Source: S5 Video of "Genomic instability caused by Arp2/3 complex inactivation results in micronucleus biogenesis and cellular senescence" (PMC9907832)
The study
The authors use cultured mouse tail fibroblasts (lacking p16Ink4a/Arf) with a floxed Arpc2 gene. 4-hydroxytamoxifen (4-OHT) activates CreER and removes ArpC2, a core subunit of the Arp2/3 complex, which nucleates branched actin; DMSO-treated 'Flox' cells are the controls. They test what loss of the complex does to the genome and the cell cycle.

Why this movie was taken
It is one of a set of live recordings of chromatin in control and knockout cells. This one shows a 4-OHT-treated (iKO) cell, filmed between about 1 and 2 days after 4-OHT was added, while Arp2/3 levels are falling. The single greyscale panel shows H2B-GFP, a transiently transfected histone that marks chromatin; actin, microtubules and the cell outline are not labelled. Widefield epifluorescence, 20x objective, 35°C chamber, one image every 12 min; 21 frames, so about 4 h if none were left out. No clock or scale bar is visible in the two frames checked; the pixel size is not given.

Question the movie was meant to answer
How do the amount, shape and arrangement of the chromatin in this cell change, if at all, over the recording?

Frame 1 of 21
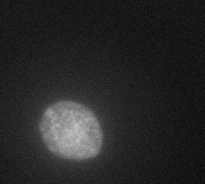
This fibroblast's chromatin is enclosed in one intact nucleus, and the cell is in interphase or at most at the very start of prophase. H2B-GFP is built into nucleosomes, so it reports where the DNA is and how densely it is packed. Here it fills a smooth, broad oval with a sharp border, as expected while the lamina and envelope still confine the genome. The texture is finely mottled, with no separate chromosomes. The mottling could be ordinary euchromatin and heterochromatin domains or the first condensation before mitosis; one widefield image cannot separate these. I see no micronucleus or detached chromatin fragment beside the nucleus.

In a normal cycle, the cell replicates its DNA, condenses it into chromosomes, aligns them on a microtubule spindle and pulls the sister chromatids into two equal sets. Actin contributes through cell rounding, cortical tension, spindle positioning and cytokinesis, and Arp2/3-nucleated branched networks are known from other work to support some of these steps, as well as the movement of damaged DNA during repair. In this cell Cre has probably deleted Arpc2, but remaining complex may persist. The recording tests whether its genome stays whole and, if the cell divides, is shared out cleanly; actin and spindle must be inferred.

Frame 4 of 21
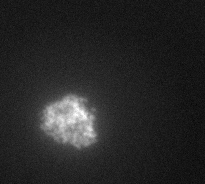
The cell has entered mitosis: its chromosomes have condensed and the nuclear envelope has almost certainly broken down, which puts it in prometaphase. For about 24 min the nucleus kept its smooth oval border while its mottling coarsened slightly, so the cell was probably in late G2 or prophase. Within the next 12 min the border became ragged, and the chromatin drew into a smaller, brighter mass of clumps and short strands. Condensin-driven compaction, and probably cell rounding that stacks chromosomes in depth, would concentrate the same H2B-GFP this way, without any added DNA. Apoptosis also condenses chromatin, but typically into smooth, dense balls, which are not seen here.

The chromosomes are not yet aligned on a plate, as expected while microtubules are still capturing kinetochores. A faint knob stands slightly apart at one edge; it could be an uncaptured chromosome, a projecting arm or a fragment. Whatever Arp2/3 has been lost by now, it has not stopped this cell from entering mitosis.

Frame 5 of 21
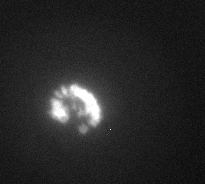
The condensed chromosomes have compacted further and left the middle of the cell, and are now arranged unevenly around a cleared centre. Within 12 min the ragged mass became a thick, bright crescent facing a smaller clump, with two small bodies bridging one gap and faint chromatin inside. I favour late prometaphase: in other cells, chromosomes often form a ring around the young spindle as microtubules and chromokinesins push their arms outward, and this would be such a ring, lopsided and broken, seen partly end-on.

An unequal anaphase with chromatin left between the two masses is also possible, though 12 min after a disordered prometaphase would be early. Apoptosis, which I played down earlier, is now harder to exclude, because smooth crescents and balls also form as dying nuclei condense.

A dim, round body sits apart near the ring's open side; it could be an unaligned chromosome, a fragment or out-of-focus chromatin. The brightest chromatin is saturated, so the two masses' DNA content cannot be compared. One cell cannot tie this arrangement to Arp2/3 loss.

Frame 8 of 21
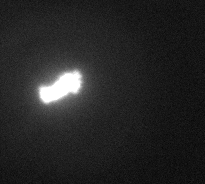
The chromosomes have gathered from the broken ring into one compact bar, most likely a metaphase plate seen nearly edge-on. Within 12 min they formed two blocks almost end to end, with a knob protruding from the larger; by 24 min the gap had closed and the knob had merged, and at 36 min the bar persists. Kinetochore microtubules and motors probably drove this congression, while spindle rotation may have turned the ring side-on. This joining argues against my earlier alternative of unequal anaphase, and the absence of scattering dense balls makes apoptosis less likely.

The plate is still uneven, broader at one end, which could reflect tilt or incompletely aligned chromosomes. The dim round body is no longer separate, but it may have joined the plate, left focus or be hidden by saturated signal. No sister sets have separated, so the spindle checkpoint may still be delaying anaphase. Any remaining Arp2/3 is unknown, but alignment has largely succeeded.

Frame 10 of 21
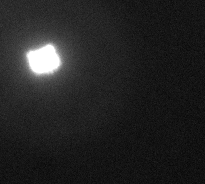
The chromosomes completed a more even plate, then within 12 min the bar contracted into a shorter, thicker block, still without two sister sets that can be told apart. At 12 min the bar had lost its narrow waist, as expected if kinetochore microtubules were still balancing forces across the plate. By 24 min the mass was nearly square and its longest dimension had fallen by about a quarter. Tilting a round plate would widen its profile but should not shorten its longest dimension, so a simple turn toward face-on view explains this poorly. A misshapen or irregularly rotated plate, a plate folding as spindle tension falls, or further clumping in a stalled or dying cell would fit. Sister sets just starting to part, with a narrow gap hidden by saturation, remain possible, but no gap shows at the unsaturated edges, and in two Flox cells from the same study the plate gave way to two well-spaced sets by the next frame.

The chromatin also shifted by more than half a plate length, through spindle or cell movement or stage drift. No separate fragment is visible. About 72 min after the first clear prometaphase, this cell is already past the two to three frames (24–36 min at the same interval) those Flox cells needed to separate their sister sets.

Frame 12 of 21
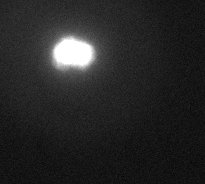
The chromosomes still form one condensed mass, so this cell has probably not separated its sister sets about 96 min after the first clear prometaphase. That weakens the possibility that the square block was an early anaphase: in two Flox cells from the same study, sister sets were already far apart one frame after the plate, and here 24 min have passed. A spindle checkpoint still delaying anaphase, with a misshapen or turning plate, fits better. Separation along the viewing axis could still hide two overlapping sets.

Within 12 min the compact block became a broader, blurred oval; by 24 min one edge had a shallow notch between two dim bulges. The broadening could be the plate turning toward face-on, but defocus and saturation also enlarge it, so it does not show more DNA or decondensation. The notch could mark uneven chromosome arms or the first hint of two sets. Continued clumping in a dying cell remains possible, although no fragments have scattered.

The mass also shifted by roughly its own width, perhaps because a rounded, weakly attached cell is moving, though stage drift is possible.

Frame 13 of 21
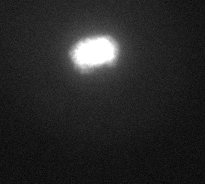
The chromosomes remain in one condensed mass about 108 min after the first clear prometaphase, so the cell has still not visibly separated its sister sets. Two Flox cells from the same study had two well-spaced sets two to three frames after first prometaphase, or 24–36 min at the same interval, so this mitosis is at least three times longer, most simply because the spindle checkpoint is still holding anaphase. Imaging stress or the histone transgene alone explains the delay less well, since the Flox cells carried the same marker, but expression and light dose may differ, and one cell cannot assign the delay to Arp2/3 loss; another iKO cell divided about as fast as the Flox cells.

The notch between the two dim bulges has not deepened: one bulge persists and the other is weaker. This argues against its having been the first gap between sister sets, and favours uneven chromosome arms or a few poorly aligned chromosomes at the edge.

The mass moved by nearly half its length and its long axis turned by roughly 15°. Stage drift alone would not turn it, so the spindle or the whole rounded cell probably rotated. Clumping in a dying cell remains possible, but no fragments have separated.

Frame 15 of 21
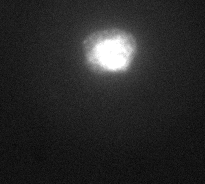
The cell is probably starting to leave mitosis, with its chromatin loosening inside one mass rather than two visibly separated sets. Over 24 min the H2B-GFP outline widened and rounded while the saturated core shrank. A dimmer, finely mottled rim with a fairly definite border appeared, widest on one side, and it was already developing after 12 min. Outward blur alone should not give this rim texture, so some chromosomes are probably decondensing, perhaps as an envelope re-forms around them.

My earlier view that the checkpoint is still holding anaphase is therefore weaker. Mitotic slippage, in which cyclin B falls without chromosome separation, would leave the duplicated genome in one nucleus. Sister sets overlapping in depth, one out of focus, could look similar, as could a plate turning face-on. The notch has filled in, and a small knob at the rim persists; it could be a chromosome arm or a budding fragment. About 132 min after prometaphase, no separate daughter nucleus is visible, and dying-cell scattering is still absent.

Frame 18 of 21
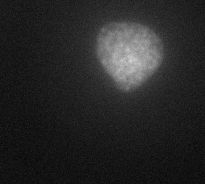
The cell has returned to an interphase-like state with one visible nucleus, which makes exit from mitosis without chromosome separation the leading reading. The dense core lost most of its saturation within 12 min, shrank to a brighter patch by 24 min, and by 36 min had blended into nearly uniform mottling. Meanwhile the nucleus expanded behind a continuous border to about its premitotic area. Falling Cdk1 activity probably let the chromatin decondense while an envelope re-formed and imported protein; flattening as the cell respreads would also enlarge and dim it.

This recovery argues against my dying-cell alternative, since pyknotic chromatin would stay dense. With the signal no longer saturated, the nucleus contains slightly more total H2B-GFP than before mitosis, by about 6%, whereas each daughter in two Flox cells received a little under half. A daughter carrying half the genome outside the view is therefore unlikely. Two overlapping daughter nuclei would keep the same total, but are less likely because the brighter zone faded without leaving a second outline. If the cell had replicated its DNA before mitosis, this nucleus is probably tetraploid; H2B-GFP is only an indirect measure of DNA.

The rim knob has dimmed into the nucleus, with no micronucleus visible. One pole is tapered, perhaps by cytoskeletal tension or uneven envelope assembly. The role of Arp2/3 loss remains untested.

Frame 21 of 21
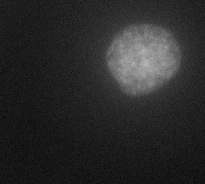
The cell is settling into interphase with one nucleus, whose chromatin is still spreading out within a continuous border. Over 36 min the nucleus widened gradually, by roughly a tenth, and H2B-GFP became slightly dimmer and more evenly mottled, with only a faint central bright patch. Its total signal stayed nearly constant, so the same chromatin was spreading over a larger area and not being lost. Nuclear import and further decondensation probably drive this growth, and flattening of the respreading cell could add to it. The tapered pole blunted at the same time, so it was probably uneven expansion or passing cytoskeletal tension, not a fixed envelope defect.

No second nucleus or micronucleus has appeared by about 204 min after prometaphase, which supports mitotic exit without lasting chromosome separation. The nucleus carries about 1.1 times its premitotic H2B-GFP, against a little under half in each Flox daughter, which makes a daughter outside the view unlikely. A brief separation between frames that collapsed back remains possible. Cytokinesis cannot be seen, and the probable tetraploidy needs a direct DNA measurement, because new H2B-GFP can also enter the nucleus. This genome condensed, aligned and returned to one nucleus; linking that to Arp2/3 loss requires many cells compared with Flox controls.

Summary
This fibroblast packaged its genome for division, gathered it on a probable spindle plate, then apparently left mitosis with all visible chromatin in one nucleus. Times count from the first frame, at 12 min per frame. H2B-GFP first marked an intact, finely mottled nucleus, probably in late G2 or prophase. By 36 min the chromosomes had condensed and the envelope had almost certainly broken down. At 48 min they formed a broken ring around a cleared centre, probably pushed outward around the young spindle. They joined into a bar by about 72 min, most likely a metaphase plate, and became one compact mass by 108 min. No separate sister sets were visible at 132 min, although two Flox cells separated theirs within two to three frames of prometaphase (24–36 min at the same interval). From about 156–168 min a dimmer, mottled rim spread around the core, so chromatin was probably decondensing as an envelope re-formed. One interphase-like nucleus was present by 204 min and kept expanding to 240 min, with about as much total H2B-GFP as before mitosis. Spindle, actin and cell division were unlabelled and are inferred.

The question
The movie largely answers it for this cell. Chromatin shape and arrangement clearly changed: intact nucleus (frame 1), condensed prometaphase chromosomes (frame 4), broken ring (frame 5), bar (frame 8), compact mass (frames 10–13), decondensing mass (frame 15), then one larger nucleus (frames 18–21). No two separated sets, daughter nuclei or lasting micronucleus were seen. The amount cannot be followed through mitosis, when the signal saturated, but the unsaturated nuclei before and after can be compared: total H2B-GFP ended at about 1.1 times its starting value, while each daughter of the two Flox cells kept about 0.45. So the chromatin was very probably not halved, and a lost daughter outside the view is unlikely. A retained duplicated genome, making a tetraploid cell, is the simplest reading; a brief separation that collapsed between frames remains possible. One cell cannot show that Arp2/3 loss caused this. Among the study's other 4-OHT-treated cells, one divided into two nuclei with a small detached body, while two others, like this one, ended with a single main nucleus.

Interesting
1. The final nucleus covers roughly 1.2 times the starting area, whereas new Flox daughter nuclei covered only about 0.3–0.4 of their parent's, though filmed for less time after division. With the undivided total H2B-GFP, this fits a retained genome. The extra area does not mean extra DNA beyond the G2 amount; flattening could contribute, and new H2B-GFP could add signal. Moderate to high confidence. Test with confocal volume, DNA content and centromere counts.

2. The cell began to exit about two hours after prometaphase. In other cells, slippage through an active checkpoint often takes several hours, so a weakened checkpoint, or anaphase that began but failed or collapsed, deserves equal weight. In other cell lines, inhibiting Arp2/3 at mitotic entry impaired spindle assembly and plate formation [PMC6520610]; this cell did form a plate-like bar, so any defect here may lie later, or some complex may remain. Low confidence. Test with cyclin B and securin reporters, Mad2, labelled kinetochores and tubulin, and imaging every minute.

3. A dim, round body beside the ring (frame 5) was later no longer separate, and no micronucleus formed. It could be a late chromosome that congressed, or a damaged fragment recaptured. Low confidence. Test with centromere and γH2AX labels in three dimensions, comparing many iKO and Flox cells.

